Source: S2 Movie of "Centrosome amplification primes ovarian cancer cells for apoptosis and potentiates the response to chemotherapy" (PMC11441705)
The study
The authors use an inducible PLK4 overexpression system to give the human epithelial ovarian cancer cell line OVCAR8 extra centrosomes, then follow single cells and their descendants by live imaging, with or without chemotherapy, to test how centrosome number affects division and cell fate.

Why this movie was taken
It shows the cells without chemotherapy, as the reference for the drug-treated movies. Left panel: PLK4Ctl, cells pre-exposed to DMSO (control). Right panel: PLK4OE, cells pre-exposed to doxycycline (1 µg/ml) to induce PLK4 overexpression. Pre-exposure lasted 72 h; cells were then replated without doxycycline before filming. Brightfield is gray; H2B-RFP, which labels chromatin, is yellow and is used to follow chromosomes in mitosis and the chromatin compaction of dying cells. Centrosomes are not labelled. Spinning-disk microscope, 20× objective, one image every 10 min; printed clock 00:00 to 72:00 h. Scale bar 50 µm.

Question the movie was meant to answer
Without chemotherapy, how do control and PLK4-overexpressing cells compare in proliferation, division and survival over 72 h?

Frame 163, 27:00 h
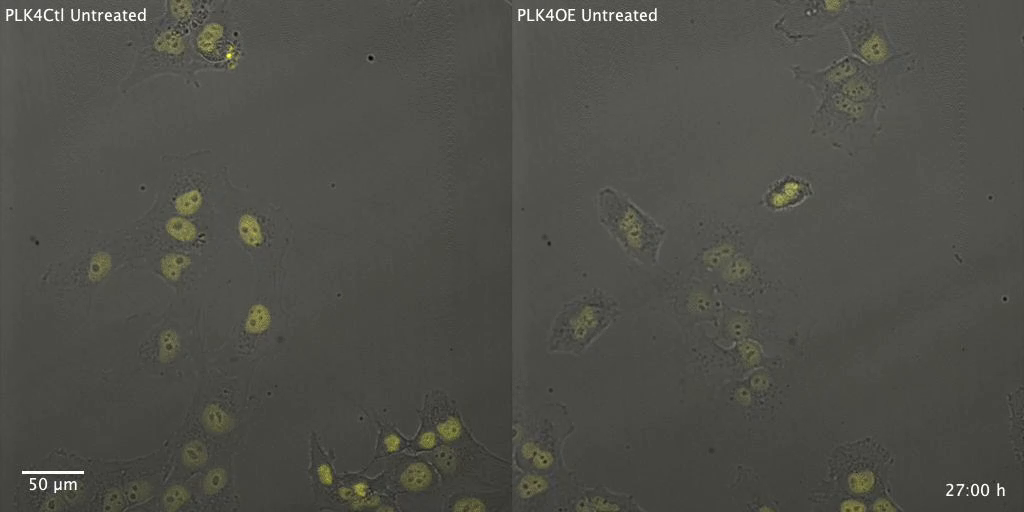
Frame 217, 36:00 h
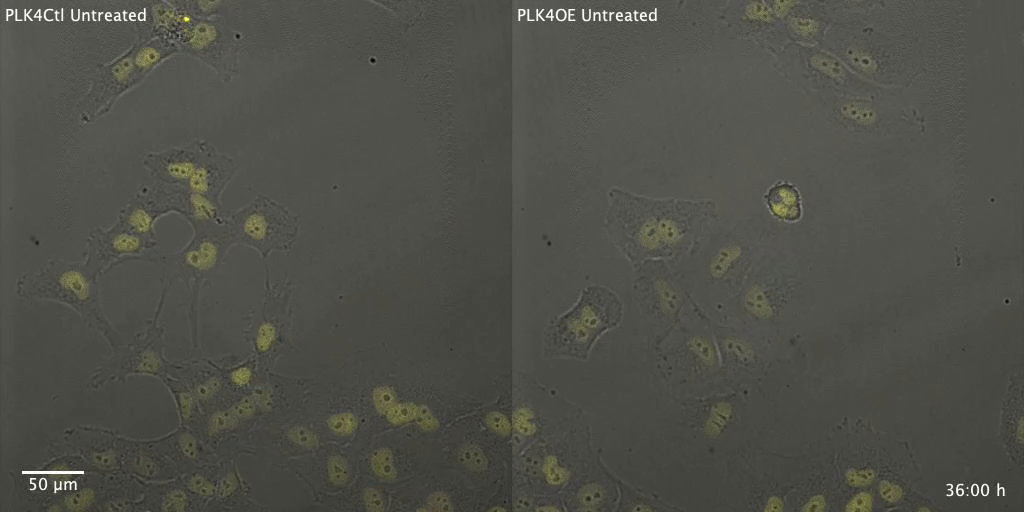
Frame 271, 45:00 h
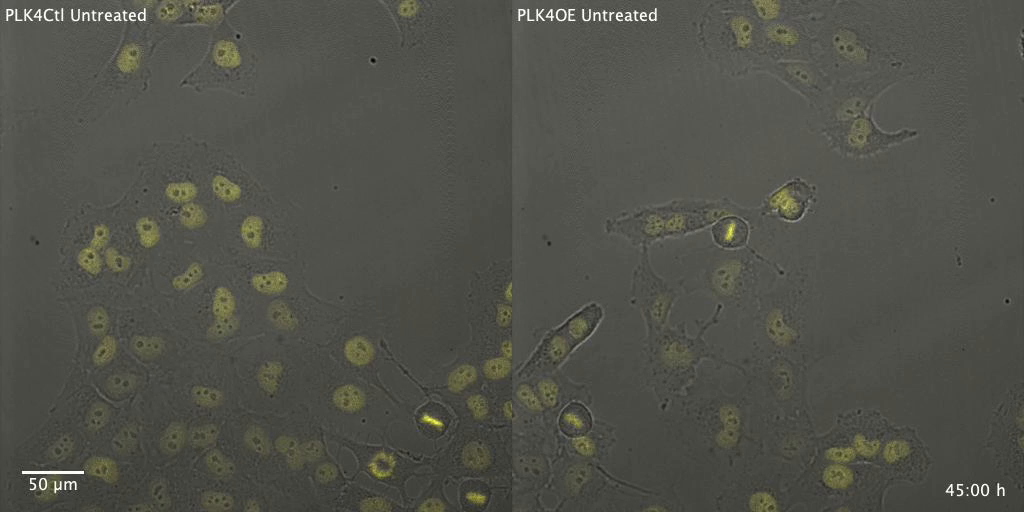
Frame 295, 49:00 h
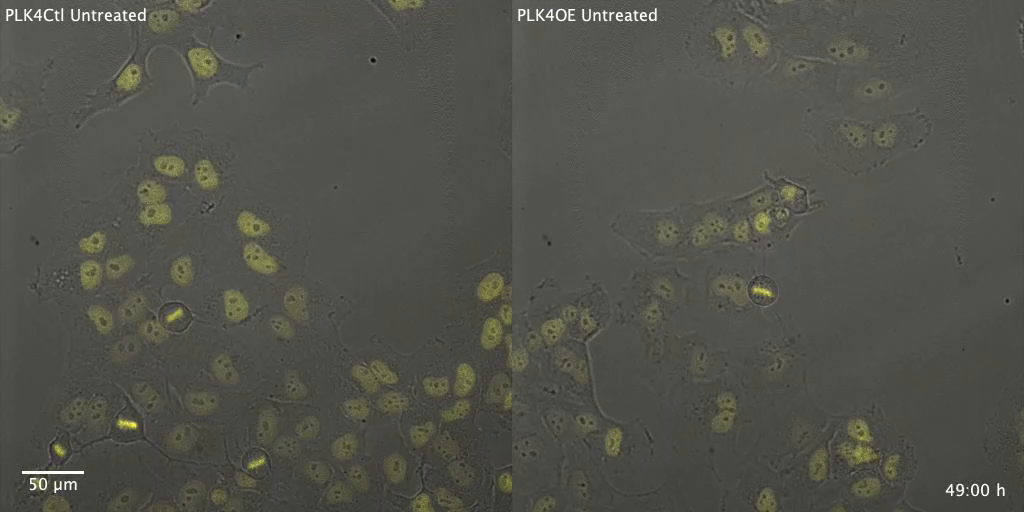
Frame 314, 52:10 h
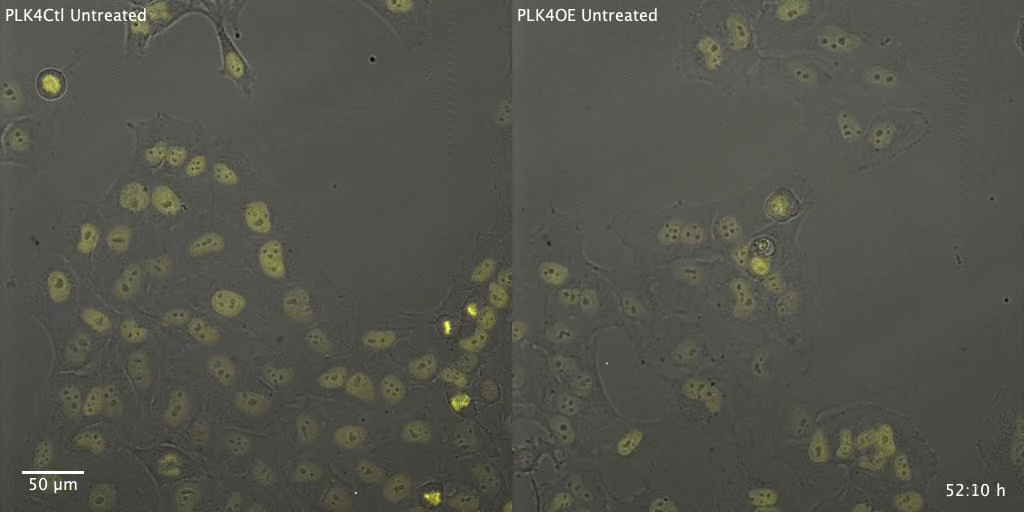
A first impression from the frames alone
The product of a plate-less mitosis stays one blebbing body for about a day, then resolves into two cells without a visible second mitosis. Seen: after 22:50 the cell keeps two or three uneven nuclear lobes in one rounded, ruffled outline until about 45:00, then flattens into two nucleated bodies by 48:00. No plate or chromatin condensation was noted in between. One body stays rounded from about 50:20 and dies near 60:20; the other divides at 56:20. Inference: either cytokinesis was completed a day late, or a binucleate cell pulled apart by crawling (traction-driven fission). Both would differ from ordinary tight sisters, which flatten soon after cleavage. Chance damage, or two sisters hidden by rounding, remain possible.

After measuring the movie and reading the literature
Daughter clump may hide one sister swallowing another
In one cell with extra centrosomes, the products of an uneven division huddled together for about a day without dividing again, and the smallest piece appears to have been swallowed by a larger one before they spread apart, so a division finished a day late is not needed to explain what was seen.

What cannot be tested comes first: with no membrane or midbody marker and one focal plane, neither shared cytoplasm nor true internalization can be proved. Everything below concerns one group of cells in one movie.

The first reader saw one multilobed body become two cells a day later with no mitosis between, and suggested late cytokinesis or traction fission. The absence of mitosis holds; the explanation is not supported.

The mother is condensed for about 70-80 min (frames 130-137), her chromatin a ring or rosette that may be multipolar or a plate seen end-on. At 138 it separates; at 139-142 there are two nuclei, a notch between them and a small H2B-positive fragment. Over the next 148 of 148 frames (140-287) no condensation occurs: brightness is 98-114 in mitosis and at most 76 afterwards. A second measure detects the later mitosis of one product at 332-339.

The body is not single. At 197-223 a small ball with its own outline and weak H2B hangs outside it. At 255-258 three outlined compartments lie together. The third was resolved in 5 of 7 and 5 of 8 sampled frames, with about 7-13% of the group's H2B. It then disappears from outside, while the lower cell gains a round inclusion that bends its nucleus into a crescent (277-287). After that cell spreads at 288, the inclusion lies beside its nucleus and becomes a bright-rimmed vacuole (294-300), carried through the host's mitosis into one daughter. Its H2B share is then 4.7-7.6%, lower than before: consistent with degradation, or with another object.

The simplest account is an unequal, possibly tripolar division whose smallest product was taken up by a sister. The spreading at 48 h then involves cells already outlined separately 5 h earlier. Against this, no boundary between the two large nuclei is resolved at about 145-247, so late cytokinesis sometime before 42:30 remains possible (about 0.25). A shared outline is weak evidence, since separate cells come to share one in S5 and S3 (one example each). The link between the birth fragment and the later ball is inferred, and the third body is lost from view for long stretches.

The untreated data (Fig 1, S1, S2F) classify multipolar and failed divisions, and the text calls multipolar division negligible without drug, which counts against my reading; I found no mention of engulfment. Durgan et al. already describe mitosis-linked entosis, including one daughter invading the other, but during or shortly after mitosis. The roughly 20 h lag and the unequal third product are what remain new: a single case of a known kind.

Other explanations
(a) Late completion of cytokinesis between the two large nuclei, any time between 23:30 and 42:30: about 0.25. For: no boundary resolved at 145-247; nuclei at opposite sides of one clear cytoplasm at 205-227. Against: early notch at 140-143 and no thinning bridge seen. (b) Traction-driven fission of a binucleate cell at spreading: about 0.07. Against: separate outlines by 255-258, about 5 h before spreading, and no stretched bridge at 286-290. (c) Failed cytokinesis with a chromatin-containing bleb pinched off and retaken: about 0.2, overlapping (a); closed outline, neck and H2B do not exclude it. (d) The inclusion is an ordinary vacuole or debris: about 0.2. Against: it carries H2B (1141-1991 units in 6 of 6 frames) near the external body's values (1382-2423) and appears as that body disappears; part of this signal could be spill-over from the bright nucleus. (e) Missed second mitosis: below 0.02. (f) Display artefact, focus or splice: below 0.03; no repeated frames (minimum inter-frame difference 1.33) and changes are gradual. Compression and one focal plane limit boundary detection.

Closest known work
PMC5505699 (Durgan 2017; opened, passages read) is nearest: entosis during or shortly after mitosis in adherent epithelial and cancer cells, including one daughter invading the other; promoted by taxane. Same: uptake among rounded mitotic products and loss of the inner one. What is left as new: about 20 h lag and an unequal, possibly tripolar, third product in a PLK4-overexpressing OVCAR8 cell; n = 1. Not opened, search extracts only: PMC9816111 (Pals1 entosis-like process with cytokinesis abnormalities), PMC6721694 (heat-stress multipolar divisions and polyploid fates), PMC6422193 (Aurora A, compromised multipolar progeny). One search for traction-driven fission found nothing relevant, which does not show absence.

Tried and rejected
Missed second mitosis: rejected by condensation measurement in 148 of 148 frames, with real mitoses detected before and after. Frame 274 peak: assigned by eye to a neighbour's anaphase. H2B level as a test of common cytoplasm: not decisive, since a small thin nucleus also looks dim. Watershed: third body resolved in 5 of 7 and 5 of 8 sampled frames; failures at 203, 207, 252, 254 and 259 are reported, not used. The host nucleus merged with neighbours in the watershed at 302-306, so no share is given there. Whether the upper product died inside a pale neighbour (round corpse beside a pale nucleus, 368-433) is not settled and not claimed.

